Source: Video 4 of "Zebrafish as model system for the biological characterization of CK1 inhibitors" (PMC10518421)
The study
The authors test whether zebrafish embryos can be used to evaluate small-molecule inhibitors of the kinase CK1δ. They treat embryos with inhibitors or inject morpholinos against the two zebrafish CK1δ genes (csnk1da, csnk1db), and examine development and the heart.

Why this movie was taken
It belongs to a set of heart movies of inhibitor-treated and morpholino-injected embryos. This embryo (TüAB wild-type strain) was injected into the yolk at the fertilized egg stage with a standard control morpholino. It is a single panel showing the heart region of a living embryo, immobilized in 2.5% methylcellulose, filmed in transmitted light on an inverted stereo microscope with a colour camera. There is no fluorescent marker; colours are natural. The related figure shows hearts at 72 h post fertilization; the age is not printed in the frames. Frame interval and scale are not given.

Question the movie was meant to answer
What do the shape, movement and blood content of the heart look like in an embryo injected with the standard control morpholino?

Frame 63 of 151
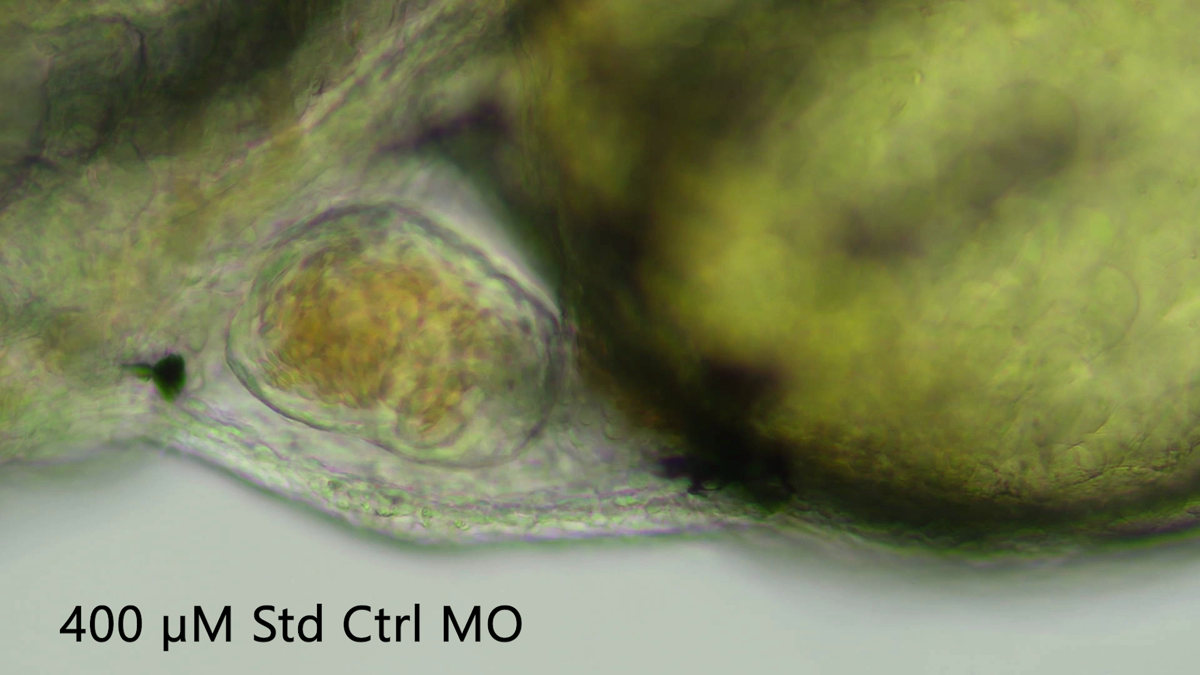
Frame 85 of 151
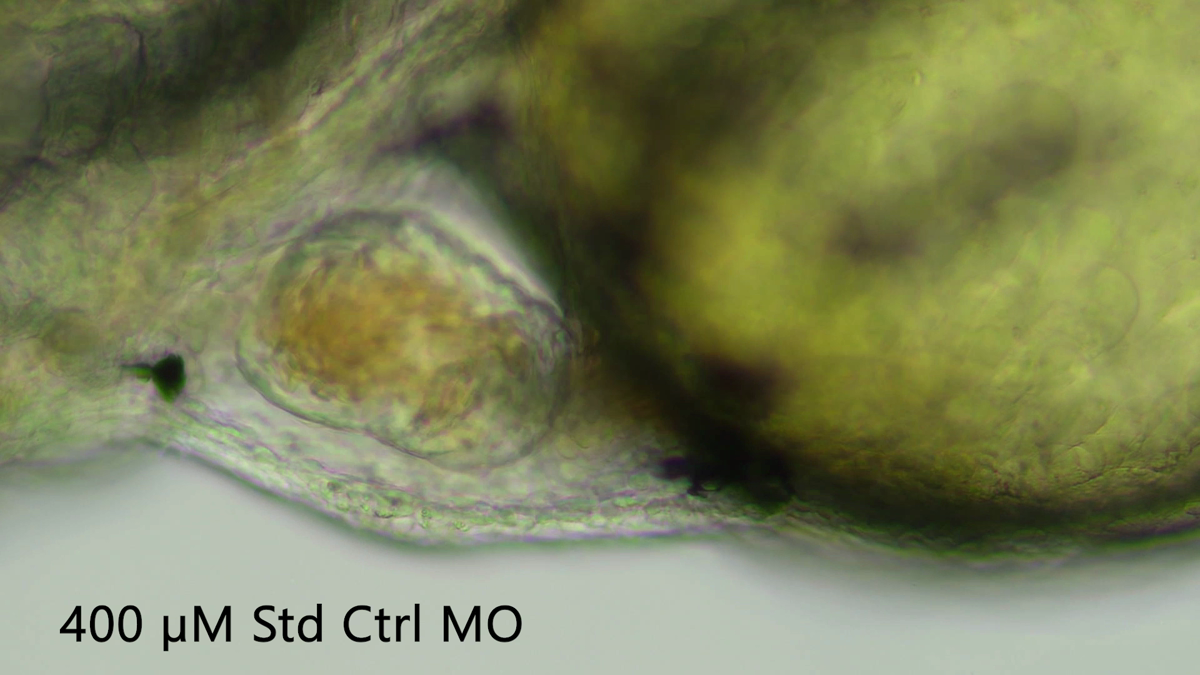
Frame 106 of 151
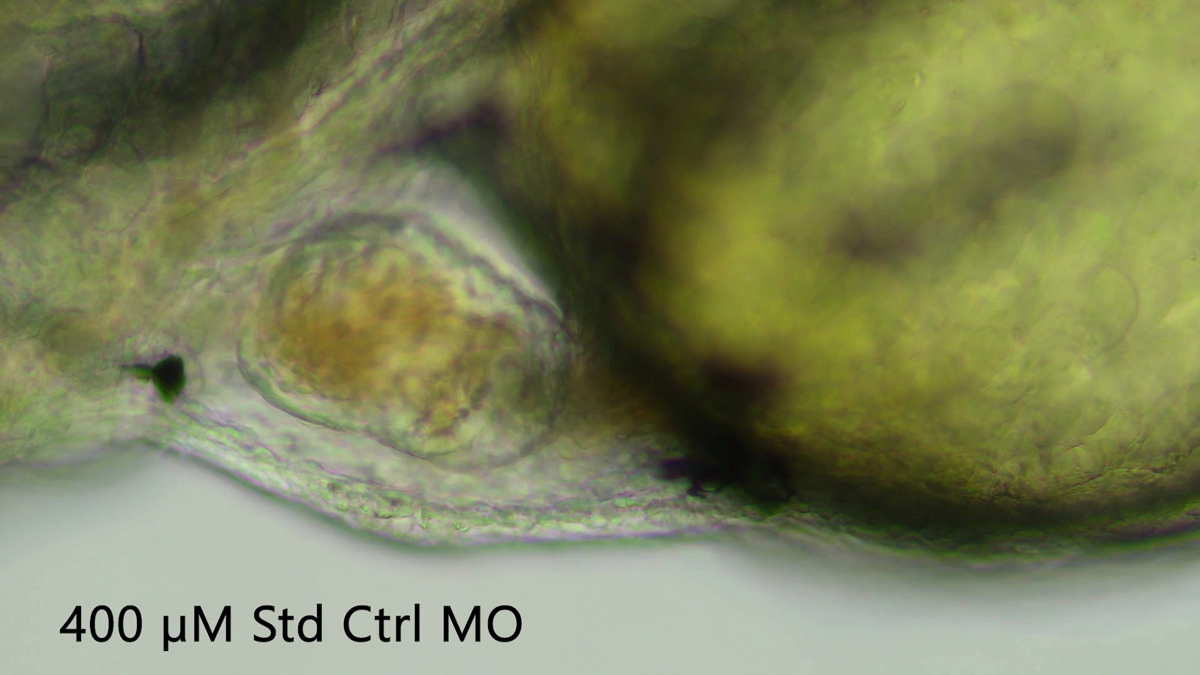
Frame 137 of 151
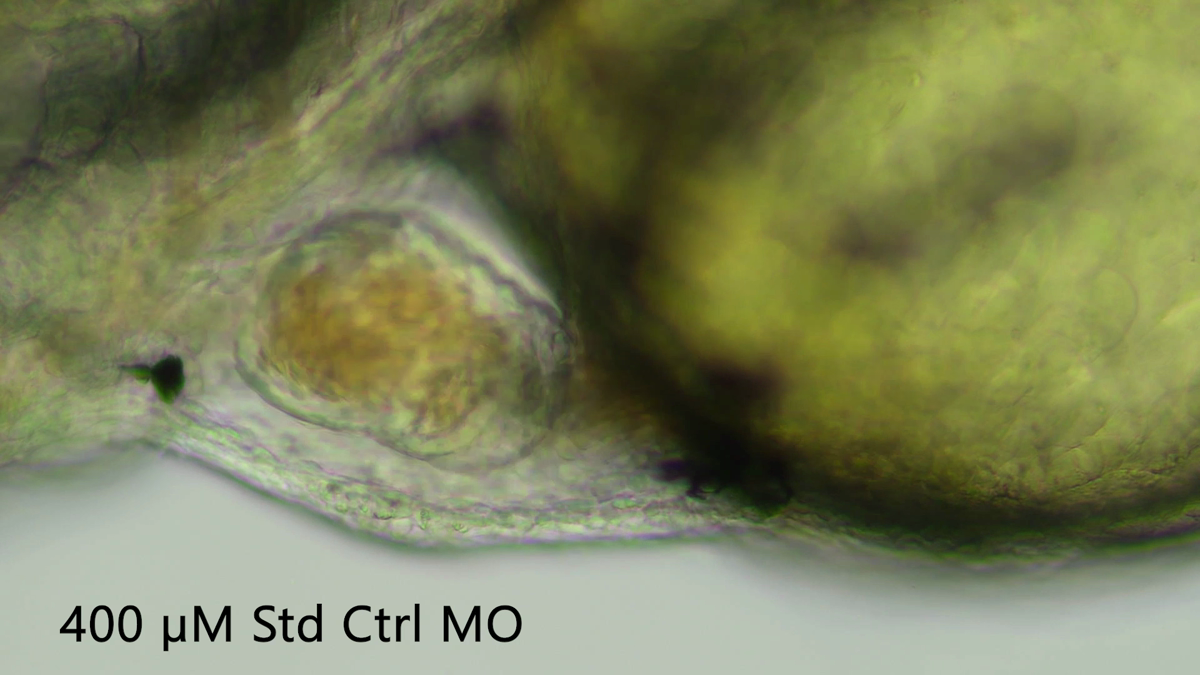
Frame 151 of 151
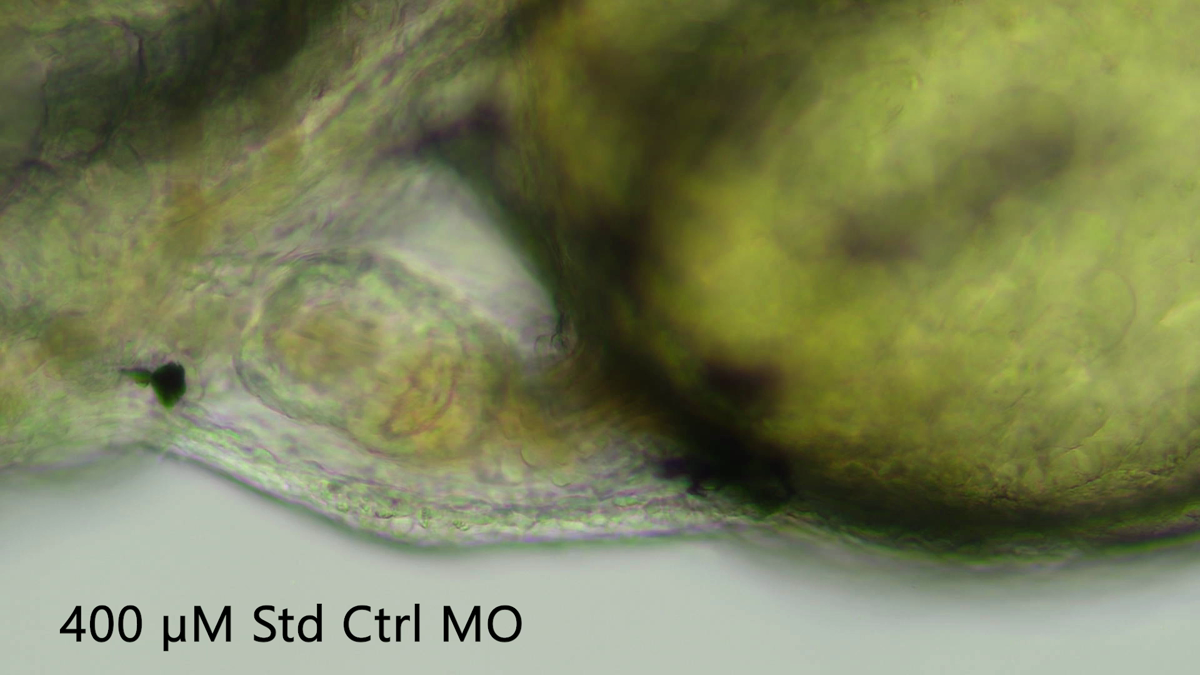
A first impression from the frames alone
The atrioventricular inlet cycles between a cell-packed pocket and a two-edged slit that widens before ventricular emptying is complete. In the frames, the inlet is a rounded pocket packed with erythrocytes at full filling (1, 125, 146). It narrows obliquely as systole starts (137-138), becomes a slit with two curved edges (26, 78, 99, 151), and is then surrounded by nested curved lines as the atrium fills (39, 48, 69, 112, 121, 142). The edges recur in the same place and order in every sampled beat, so they are structure rather than chance packing of cells. Inference: they are canal cushions or immature leaflets seen nearly face-on, which would mean the canal axis runs partly along the line of sight in this looped heart. The gap opens while the ventricle is still emptying, so either the filling atrium stretches the canal or closure is incomplete. The background describes no valve behaviour.

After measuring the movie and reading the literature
Heart inlet outline widens as the ventricle empties
In one control zebrafish embryo, the outline of the passage between the two heart chambers grew about one and a half times wider from early to late in each of 14 beats, starting while the ventricle was still emptying, but the movie does not show an open valve or blood leaking back.

Three tests that the valve reading needs are missing or came out empty. There is no endocardial marker and no depth in this movie. Cell tracking for flow direction failed. The one comparable view, in the csnk1db morpholino movie, could be judged only by eye.

Blood enters the embryonic zebrafish ventricle through a short canal that is turning its lining into a valve. In this single control-morpholino embryo the first reader saw the inlet change from a blood-packed pocket to a two-edged slit that widened before the ventricle was empty. That appearance is real.

The heart beats every 10.4 frames, with negligible drift and no repeated frames. Averaged across beats at matched phase, blood cells blur away but two curved edges and an outer ring stay sharp. The atrium-side edge runs unbroken from the margin of the blood pocket at full filling into the slit, which argues for a boundary of the lumen and against an unrelated overlapping fold.

The edges are about 29 px apart shortly after emptying begins, about 39 px by mid-emptying and about 46 px just before the atrium ejects. In 14 of 14 beats they were wider before that beat's ventricular minimum than early in emptying; the first tracker gave 13 of 14 for early to mid. Both trackers were guided by the average beat, so these counts overstate independence. The edges never meet.

The step to an opening valve is not supported. From phase 0.27 on, the inside of the lens is hardly different in colour from its surroundings; both may be tinted by out-of-focus atrial blood (inference). Leakage is neither shown nor excluded. The pattern also moves 30-46 px per beat, and a funnel moving through one focal plane could add apparent widening.

A canal that contracts early and then relaxes as the atrium fills fits best, but that cause is inferred. Video6 looks consistent by eye, in a different, perturbed embryo.

The source paper's searched text, its heart figure and the supplements opened show no valve behaviour, and it calls this heart wild-type. Published work already describes canal and valve motion, flow reversal and relaxation near the canal. The nearest paper opened places the closed valve state during atrial filling, when this outline is wide; the edges are therefore more likely rim or walls than sealing leaflet tips (inference).

Verdict: an ordinary canal cycle, measured in one embryo. Fast endocardial imaging with depth would decide whether the rim truly widens.

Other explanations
1. Optical-section effect, about 0.18 as the main cause: a funnel-shaped canal moves through the focal plane and a wider section comes into focus. For: shift of 30-46 px per beat. Against: both edges stay sharp through phase 0.15-0.65. Not excluded.
2. Fold of chamber wall at the canal groove, about 0.13. For: Videos 5 and 6 show paired dark lines with a bright core in the folded lower wall. Against: edge B is the blood pocket margin and blood passes through the spot.
3. Incomplete closure with back-flow, about 0.12 as an addition to the main explanation. For: reversed flow is known at these stages, and the edges never meet. Against or silent: no colour excess inside the lens from phase 0.27; cell matching beat its null in only 6-13% of frame pairs before phase 0.5 and 29-36% after. Neither shown nor excluded.
4. Chance packing of cells, under 0.02.
5. Drift, focus change or repeated frames, under 0.02.

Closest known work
Nearest opened: PMC8794269 (passages read). Same: beating zebrafish canal, views from the ventricle through the canal lumen at 65-98 hpf, leaflets from as early as 72 hpf. Differs: open state is given during atrial contraction and closed state during atrial filling, whereas the outline here is wide during atrial filling; its width should not be read as valve opening.
PMC2773122 (passages read). Same: canal flow through the cycle, reversed flow at 36-58 hpf. Differs: measures flow direction, not an outline.
PMC8284633 (passages read). Same: 3-dpf hearts, flow reversal at end of systole and diastole, relaxation next to the canal. Differs: fluorescent, 200 volumes per second.
PMC3751826 (passages read). Same: moving endocardial canal walls, back-flow falling with age. Differs: simulation, other stages.
Scherz et al. 2008 is probably closer still; seen only as a reference, not opened.
Left as new: only the pixel timing of one oblique outline in one control embryo.

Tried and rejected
Cell-texture tracking for flow direction failed before phase 0.5 (6-13% of pairs above the 95% null) and was weak after it (29-36%). Reading the lens as a blood-filled opening from colour failed from phase 0.27 on. Measuring the Video6 gap by line kymographs failed: no line stayed on the canal through the beat, so that comparison remains by eye. Chance packing and drift were rejected. The first edge tracker used windows read from the kymograph, which could build in the trend; it was repeated from one seed per edge and per beat. The 15 line placements in a check still used the first windows, so they test placement and not the trend.

